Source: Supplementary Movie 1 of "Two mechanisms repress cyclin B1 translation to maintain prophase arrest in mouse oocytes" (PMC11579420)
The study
The authors use Trim-Away, in which an injected antibody and Trim21 mRNA cause rapid degradation of the antibody's target, to remove RNA-binding proteins from late-stage mouse oocytes within hours. They test what these proteins do in prophase arrest and in the meiotic divisions.

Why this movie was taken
It is part of the live imaging of meiotic maturation. Two oocytes are shown side by side: left, injected with control IgG; right, injected with an antibody against DDX6, an RNA-binding protein. Green is mClover3-MAP4-MTBD, which labels microtubules; magenta is H2B-mRFP, which labels chromosomes. Images are from a confocal microscope. The printed clock runs from 0.0 to 19.5 h over 40 frames (about 0.5 h apart); in the matching figure, time is hours after nuclear envelope breakdown. Scale bar 10 µm.

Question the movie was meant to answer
How do the spindle and chromosomes behave through meiotic maturation in an anti-DDX6 oocyte compared with a control IgG oocyte?

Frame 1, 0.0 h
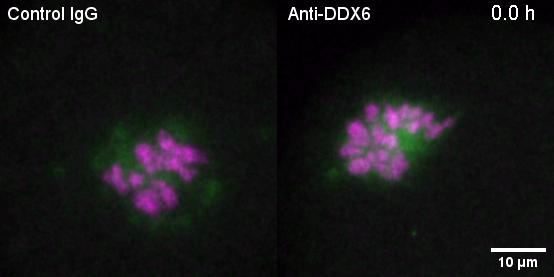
A fully grown mouse oocyte is transcriptionally silent, so it has to run meiosis on stored mRNAs and proteins. DDX6 is a DEAD-box helicase known from other work to help repress and store mRNAs. Removing it tests whether the division machinery still works when that control is disturbed. After nuclear envelope breakdown, 20 bivalents (paired homologous chromosomes) are released into the cytoplasm. Mouse oocytes lack centrioles, so acentriolar microtubule-organizing centres and chromatin-driven nucleation normally build a microtubule mass that becomes bipolar over several hours. The bivalents then align, homologues separate, one set goes into a small polar body, and the egg arrests at metaphase II.

Both oocytes are at the very start of this, around envelope breakdown. H2B marks condensed, separately visible chromosome bodies, scattered over roughly 15–20 µm with no metaphase plate. MAP4-MTBD shows only faint, unfocused microtubules around and between them, with no poles. In the anti-DDX6 oocyte the chromosomes form a partial ring around a somewhat brighter microtubule patch, while the control's microtubules are weaker and more dispersed. That probably reflects a small difference in timing or focal plane, and one pair of cells cannot yet show a DDX6 effect. Chromosome condensation and entry into prometaphase have evidently occurred in both.

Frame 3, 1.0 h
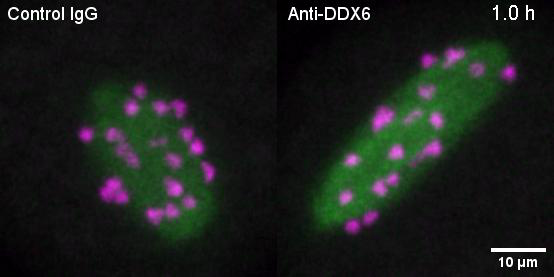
Both oocytes have built a spindle-like microtubule mass and dispersed their bivalents over it, but the anti-DDX6 oocyte has done so faster and to a greater length. Its microtubules, marked by MAP4-MTBD, form a rod about 50 µm long within the first half hour and then hold that length. The control first makes a rounded mass with bivalents around its surface, and only by 1.0 h has it stretched to a blunt, broader body of about 35 µm.

In mouse oocytes, KIF11 (kinesin-5) slides antiparallel microtubules apart to turn the ball bipolar, while chromosomes move along the spindle surface (PMC12457643). H2B fits that in the control. In the anti-DDX6 oocyte the bivalents are strewn almost end to end, as if carried apart by the elongation. Neither has a plate yet.

The gap is too large to be a focal difference alone, but a DDX6 effect does not follow. A second control oocyte from the same study already has a spindle about 39 µm long at 1.0 h, with its bivalents strewn along it, so a long early spindle also occurs with control IgG. Variation between oocytes is the safer reading; release of stored mRNAs for spindle factors is a guess.

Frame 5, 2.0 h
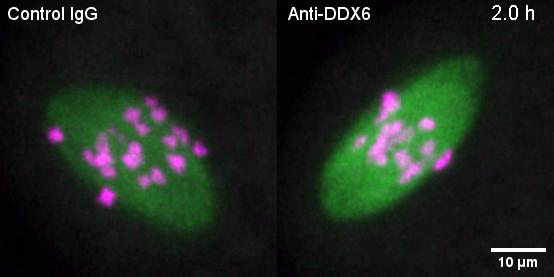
Both oocytes are now moving bivalents toward the spindle middle, and the anti-DDX6 oocyte is further along. At 1.5 h its bivalents crowd into a horseshoe around the central microtubules, with a few stragglers near both ends. By 2.0 h the stragglers have come in too, leaving a loose, uneven central cluster rather than a plate. The spindle shortens from about 47 to 40 µm and broadens, so its early extreme length was transient; tilt could add to the shortening but would not gather the chromosomes.

The control spindle instead lengthens to nearly 40 µm. Its bivalents leave the surface arrangement and begin to collect centrally, though two or three remain outlying.

In other work, motors carry bivalents along microtubules to an equatorial belt well before kinetochores attach stably, which probably explains this early movement. The spindle lengths have converged, so anti-DDX6 looks more like altered early timing than failed assembly. Its stronger MAP4-MTBD signal suggests denser microtubules, but reporter expression could differ.

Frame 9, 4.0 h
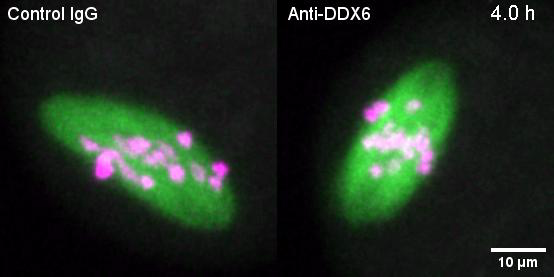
Both oocytes are in prolonged prometaphase, but the anti-DDX6 oocyte now has the clearer equator. Its bivalents gather into an oblique band by 3.0 h, loosen, then form an uneven band across the spindle at 4.0 h, with several stragglers on either side. Over the same steps its spindle appears to shorten from about 38 to 34 µm. Bivalents may be losing and regaining their hold, but a spindle tipping out of the imaging plane would shorten the outline and widen the band together, so part of this loosening may only be apparent.

The control spindle stays near 40 µm but narrows. Its bivalents remain strewn along about half its length, and one lies toward a pole at 3.0 h but no such outlier remains at 3.5 h. The central gathering at 2.0 h therefore did not progress.

In other work, mouse kinetochore attachments are repeatedly released and remade, stabilising slowly as Cdk1 activity rises. That probably explains the control's unsettled congression. MAP4-MTBD has brightened in both, most in the control, so the gap has narrowed. This favours a timing difference over a fixed difference in microtubule density, although reporter accumulation could contribute.

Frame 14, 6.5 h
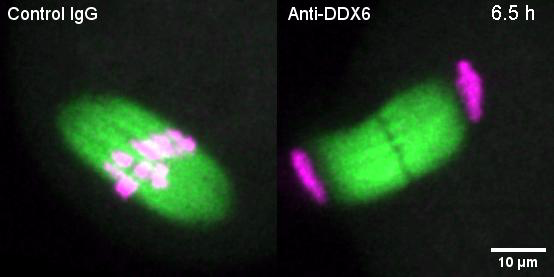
The anti-DDX6 oocyte has entered anaphase I and separated its homologues, while the control is still congressing. In the anti-DDX6 oocyte, the band looks loosest at 4.5 h, about 12 µm deep on a spindle that appears only 31 µm long. At 5.0 h the spindle appears 38 µm long and the band about 7 µm deep. A spindle tilting and then returning to the imaging plane would change both together, so much of the loosening was probably apparent, although real tightening may contribute. Several bivalents now look stretched along the spindle axis, as expected when homologous kinetochores are pulled toward opposite poles, and by 6.0 h they form a compact, slightly uneven plate. By 6.5 h two tight sets lie about 33 µm apart, with no visible laggards.

In other work, satisfying the checkpoint lets APC/C trigger securin and cyclin B destruction, and separase then cleaves arm cohesin. That probably happened here within half an hour. The dark line across the midzone probably marks antiparallel overlaps, where the bundling protein Prc1 gathers in mouse anaphase I (PMC7253481) and may exclude MAP4-MTBD. The spindle has also turned, but no polar body is resolved.

The control's bivalents draw from about 21 µm along the spindle at 4.0 h into an oblique belt about 10 µm deep. The anti-DDX6 treatment has not prevented homologue separation; the earlier anaphase fits this cell's head start.

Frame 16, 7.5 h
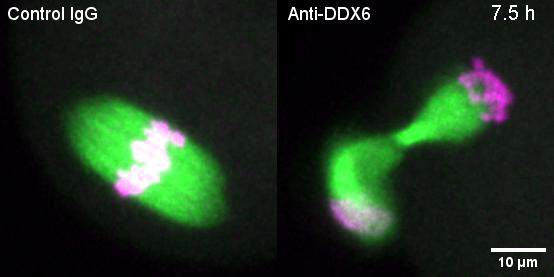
The anti-DDX6 oocyte is in telophase I, apparently dividing its cytoplasm. Its midzone microtubules narrow from about 14 µm to 6 µm by 7.0 h and to under 4 µm by 7.5 h, as expected if a contractile actomyosin ring is squeezing them into a midbody. In other work, RhoA activated at the midzone and cortex drives that ring.

The half-spindle beyond the edge of the egg cytoplasm curls with its chromosomes, probably because it is confined in a forming polar body, although no membrane is labelled. There the H2B-marked set merges into one blurred mass. The set on the cytoplasm side instead loosens into a ring-like array of separate bodies. It stays condensed rather than forming a nucleus, consistent with entry into meiosis II without interphase. The anti-DDX6 treatment has therefore not visibly blocked this constriction.

The control is still at metaphase I. Its last off-centre bivalents join the belt between 7.0 and 7.5 h, giving a thick, uneven plate, so its delay looks like slower progression rather than arrest.

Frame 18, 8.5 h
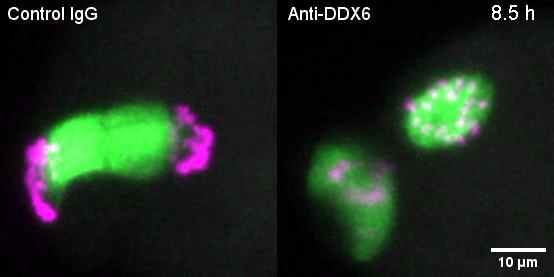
The control oocyte has now separated its homologues, about 1.5 h after the anti-DDX6 oocyte, while the latter has moved on to building its meiosis II spindle. The control's thick plate splits within half an hour into two sets about 24 µm apart at 8.0 h, reaching 26 µm by 8.5 h, with no visible laggards, so its slow alignment still ended in complete separation. Its midzone remains about 11 µm wide, so constriction has barely begun. By 8.5 h the spindle bends and one set flattens along the darker, cell-free side, probably pressed against the cortex where the polar body will form.

In the anti-DDX6 oocyte, the thin microtubule bridge is gone by 8.0 h, consistent with midbody disassembly or severing. Its egg-side microtubules reorganise into an oval mass that contracts from about 23 to 18 µm by 8.5 h, with close to 20 condensed bodies, probably dyads, spread around its edge. High residual or renewed Cdk1 activity probably keeps them condensed. The sister compartment keeps weaker microtubules and clumped chromatin, as expected for a polar body.

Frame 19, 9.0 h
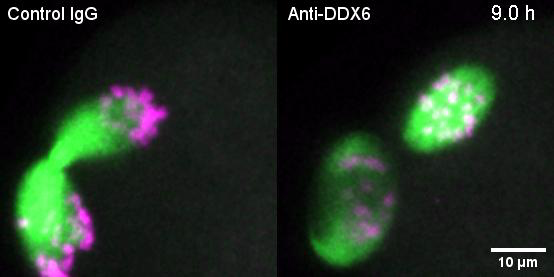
The control oocyte is now dividing its cytoplasm, with constriction about as fast as in the anti-DDX6 oocyte. Its midzone microtubules narrow from about 11 to 5 µm in half an hour, probably squeezed toward a midbody by the contractile ring. The spindle folds sharply at this waist, and the half on the cell-free side swings along the cell edge, as expected if a forming polar body confines it. The egg-side chromosomes loosen into a ring of condensed bodies, as in the anti-DDX6 oocyte at 7.5 h. Control telophase therefore follows the same course about 1.5 h later.

In the anti-DDX6 egg, the microtubule mass lengthens slightly to about 20 µm. Its chromosomes leave the rim and mix through the middle, without a plate. Motors are probably starting to make the meiosis II spindle bipolar. The polar body's chromatin disperses into clumps and an arc, and its microtubules thin out except along the outer edge, with no organised spindle.

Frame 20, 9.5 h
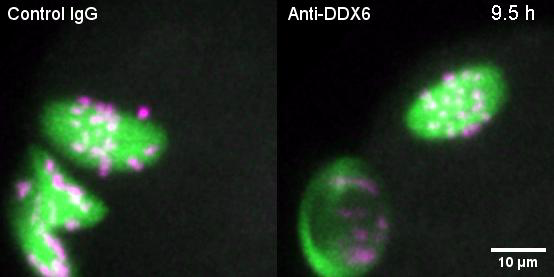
The control oocyte has finished separating its microtubules into egg and polar-body halves, and its egg-side array is starting to reorganise for meiosis II. Its thin midzone bridge is gone, leaving a narrow dark gap between the two microtubule masses, consistent with midbody disassembly or severing. The egg-side microtubules form an elongated body about 22 µm long. Most of its chromosomes have moved from the telophase ring into a loose central group, with two near one end and one just off the array, probably not yet captured. The anti-DDX6 egg had an array of the same size, just after losing its own bridge, at 8.0 h, so this is probably a transitional mass rather than a finished spindle and the 1.5 h lag is unchanged. The control's polar-body microtubules are angular and still dense, with distinct chromosomes along their edges.

The anti-DDX6 egg's spindle stays oval, about 19–20 µm long, and its dyads remain scattered without a belt, so it is still in early prometaphase II. In its polar body, microtubules clear from the interior and concentrate in a crescent along the outer side, with chromatin still dispersed.

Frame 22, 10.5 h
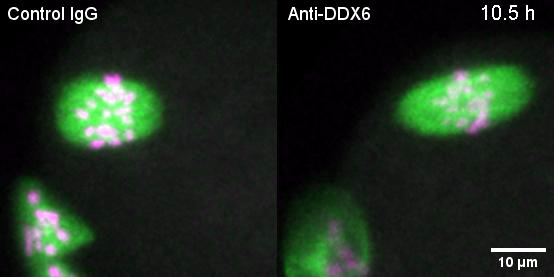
The anti-DDX6 egg is now aligning its meiosis II dyads. They stay scattered along an oval spindle of about 19 µm through 10.0 h, then gather within half an hour into an uneven central belt, while the spindle stretches to about 25 µm and its ends clear of chromosomes. Antiparallel sliding probably extends the spindle as motors and kinetochores bring dyads inward.

The control's microtubules first contract to a rounded mass of about 17 µm at 10.0 h, with chromosomes mostly near the rim, then form a broad oval of about 19 µm with dyads collecting centrally. The off-spindle chromosome has apparently joined. Tilt could contribute to the rounding, but the contraction repeats what the anti-DDX6 egg did at 8.5 h, which keeps the control about 1.5 h behind.

The two polar bodies differ. The control's keeps bright, rod-like chromosomes among dense microtubules, whereas the anti-DDX6 one holds dimmer, hazy chromatin among sparse microtubules. Its chromatin has probably begun to decondense or degrade, although depth could add to the blur; polar-body decay varies between cells, so this need not reflect DDX6.

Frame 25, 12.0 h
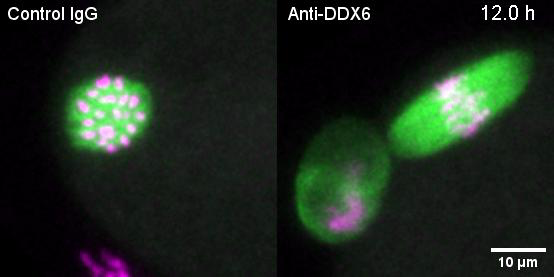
The anti-DDX6 egg now has a bipolar meiosis II spindle at or near metaphase. By 11.0 h the spindle stretches to about 30 µm, and its dyads form a compact but uneven band about 6 µm deep across the middle. They hold that region through 12.0 h, with no separation of sisters. In other work, Emi2 blocks APC/C at this stage to keep the egg arrested (PMC1794241); this hold is still too short to show that arrest.

The control's microtubule outline shrinks to a near-circle of about 18 by 14 µm, with roughly 20 bodies spread evenly across it. The spindle has probably tilted so that its plate is seen nearly end-on, although a rounded prometaphase mass is possible, so its apparent width is not evidence of failed alignment.

The control's polar body abruptly loses its MAP4-MTBD signal between 10.5 and 11.0 h. Its rod-like chromosomes reappear about 12 µm further along the egg's edge and then barely move. Rupture with loss of microtubules and soluble reporter is likely, and the remnant probably shifted as it collapsed. The anti-DDX6 polar body keeps faint, rim-enriched MAP4-MTBD and gathers its chromatin into a clump; it also moves about 10 µm up against the end of the meiosis II spindle by 12.0 h.

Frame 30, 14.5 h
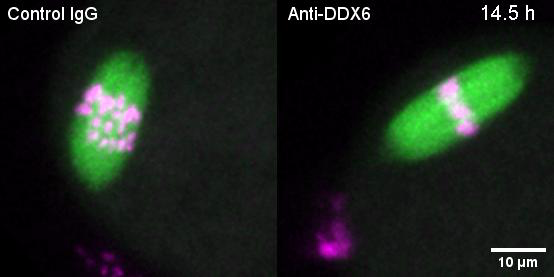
The anti-DDX6 egg has completed meiosis II alignment and is holding. Its dyads tighten from an uneven band about 6–7 µm thick to a straight plate about 4 µm thick by 14.5 h, while the spindle stays near 30 µm long. Gradual stabilisation of bioriented kinetochores probably sharpens the plate. No sisters have separated since the band formed at 11.0 h, which is better evidence for metaphase II arrest and suggests that the arrest mechanism still works after the anti-DDX6 treatment.

The control's circular outline lengthens steadily to about 26 µm and its poles clear, while its dyads form a broad, open belt. A spindle turning from end-on toward an oblique view explains this well and supports my tilt reading, though some true elongation is possible.

The anti-DDX6 polar body bundles microtubules along its rim by 13.0 h, then loses MAP4-MTBD by 13.5 h while chromatin persists. The control's did so earlier, so this probable rupture is not specific to DDX6 loss.

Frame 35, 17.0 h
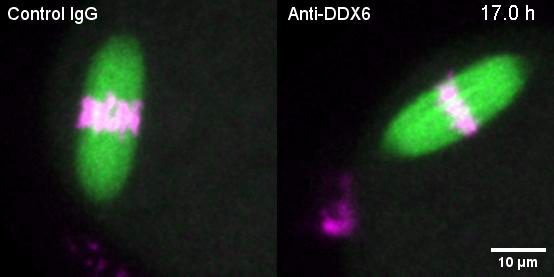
The control egg now shows a bipolar metaphase II spindle with all visible dyads at its equator, so both eggs have reached the same state. Its spindle lengthens from about 26 to 30 µm, matching the anti-DDX6 spindle, while the open belt narrows from about 9 µm to an uneven band about 6 µm thick by 16.5 h. A disc turning from oblique to nearly edge-on, with some real tightening, explains this best. The small gap in the plate at 17.0 h fits residual tilt of a ring of dyads. The polar-body chromosomes barely move meanwhile, so the spindle probably turns within the egg rather than the whole egg rolling. In other work, actin-dependent forces orient this spindle along the cortex.

The anti-DDX6 egg keeps a plate about 4 µm thick on a spindle of about 30 µm, with no sister separation. Six hours of alignment strengthens the case for metaphase II arrest after the anti-DDX6 treatment. Its polar-body chromatin jumps about 10 µm along the egg edge at 16.0 h and partly back while the spindle holds still, so that remnant is loosely attached. The control's thicker plate is not clear evidence of poorer alignment, given its tilt.

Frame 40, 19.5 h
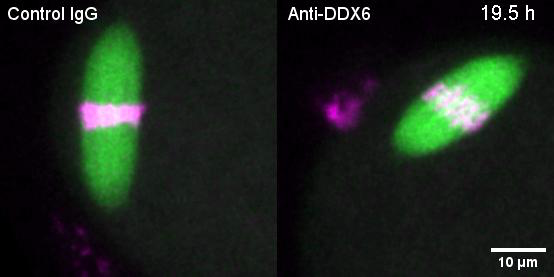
Both eggs remain in a metaphase II-like state without separating sister chromatids, so neither shows spontaneous anaphase II by the end. In the control, the last gap in the plate closes and the dyads form a compact band about 4–5 µm thick on a spindle near 33 µm long. This strengthens my tilt reading, with real tightening also possible.

The anti-DDX6 plate stays compact through 19.0 h, then opens into a gapped band about 6–7 µm thick at 19.5 h, while its spindle appears to shorten by only about 2 µm, from 30 to 28 µm. Tipping the spindle by about 20° out of plane would give both changes, because the 10 µm wide disc of dyads would then be seen obliquely; late loosening of alignment is possible, and a single frame cannot tell them apart. Its polar-body chromatin shifts about 19 µm along the egg edge, in uneven steps, while the spindle barely moves. The remnant has probably slid over the surface.

In this pair, the anti-DDX6 treatment coincided with an earlier anaphase I but spared spindle assembly, homologue separation, apparent polar-body formation and metaphase II-like arrest.

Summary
A mouse oocyte completes meiosis on stored mRNAs and proteins, without centrioles. Microtubules assemble around condensed bivalents, motors make the array bipolar and gather the chromosomes, and anaphase I sends one homologue set into a polar body. The egg then builds a second spindle and waits for fertilisation.

Both oocytes began with scattered bivalents and faint microtubules at 0.0 h. By 1.0 h the anti-DDX6 oocyte had a rod-like spindle about 50 µm long, while the control had only just stretched from a ball to about 35 µm. Both congressed slowly, with bivalents still straying at 4.0 h. Homologues had separated by 6.5 h in the anti-DDX6 oocyte and by 8.0 h in the control. Midzones narrowed to about 4–5 µm by 7.5 h and 9.0 h, and neither oocyte showed laggards. The anti-DDX6 egg had a bipolar meiosis II spindle with a chromosome band by 11.0 h. The control's, probably end-on around 12.0 h, was clear from the side by 17.0 h. No sister separation was seen in either egg by 19.5 h.

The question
The movie answers this partly. The anti-DDX6 oocyte completes the same sequence as the control: spindle assembly (1.0–4.0 h), homologue separation (6.5 h; control 8.0 h), apparent cytoplasmic division (7.5 h; control 9.0 h), and a metaphase II-like hold through 19.5 h. DDX6, if efficiently removed, is therefore not visibly essential for these steps. The clearest difference is anaphase I about 1.5 h earlier. A second control, in the study's other movie, also separated its homologues at 8.0 h, but its spindle overextended early much as the anti-DDX6 spindle did, and its meiosis II band was present by 10.0–11.0 h, no later than the anti-DDX6 egg's. One anti-DDX6 cell against two controls cannot separate a modest effect from normal variation or an imprecise zero time. The movie does not show DDX6 loss itself, prophase arrest, kinetochore attachments, exact chromosome counts or developmental competence.

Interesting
1. Anaphase I comes at 6.5 h in the anti-DDX6 oocyte and at 8.0 h in both available controls. DDX6 represses translation in other systems (PMC5291280), so its loss might speed the supply of cell-cycle regulators. Confidence that DDX6 loss causes this is low. Early spindle overextension is not a good explanation, because the second control reached about 45 µm at 1.5–2.5 h with strewn bivalents and still divided at 8.0 h. Many oocytes timed precisely from envelope breakdown, DDX6 rescue, and cyclin B or securin reporters would test it.

2. Both polar bodies lose MAP4-MTBD signal while chromatin remains, by 11.0 h in the control and 13.5 h in the anti-DDX6 oocyte. The second control's polar body did the same by 11.0 h, so this is not specific to the anti-DDX6 treatment. Membrane rupture is likely, with moderate confidence; reporter loss or microtubule disassembly alone is possible. A membrane marker, inert cytoplasmic dye and death-dye entry would distinguish these.

3. The anti-DDX6 plate, about 4 µm thick until 19.0 h, opens to about 6–7 µm at 19.5 h as its spindle appears about 2 µm shorter. A tilt of about 20° accounts for both and is most likely; slow loss of alignment or cohesion is a low-confidence alternative. Three-dimensional kinetochore tracking and chromosome spreads over longer arrest would test it.

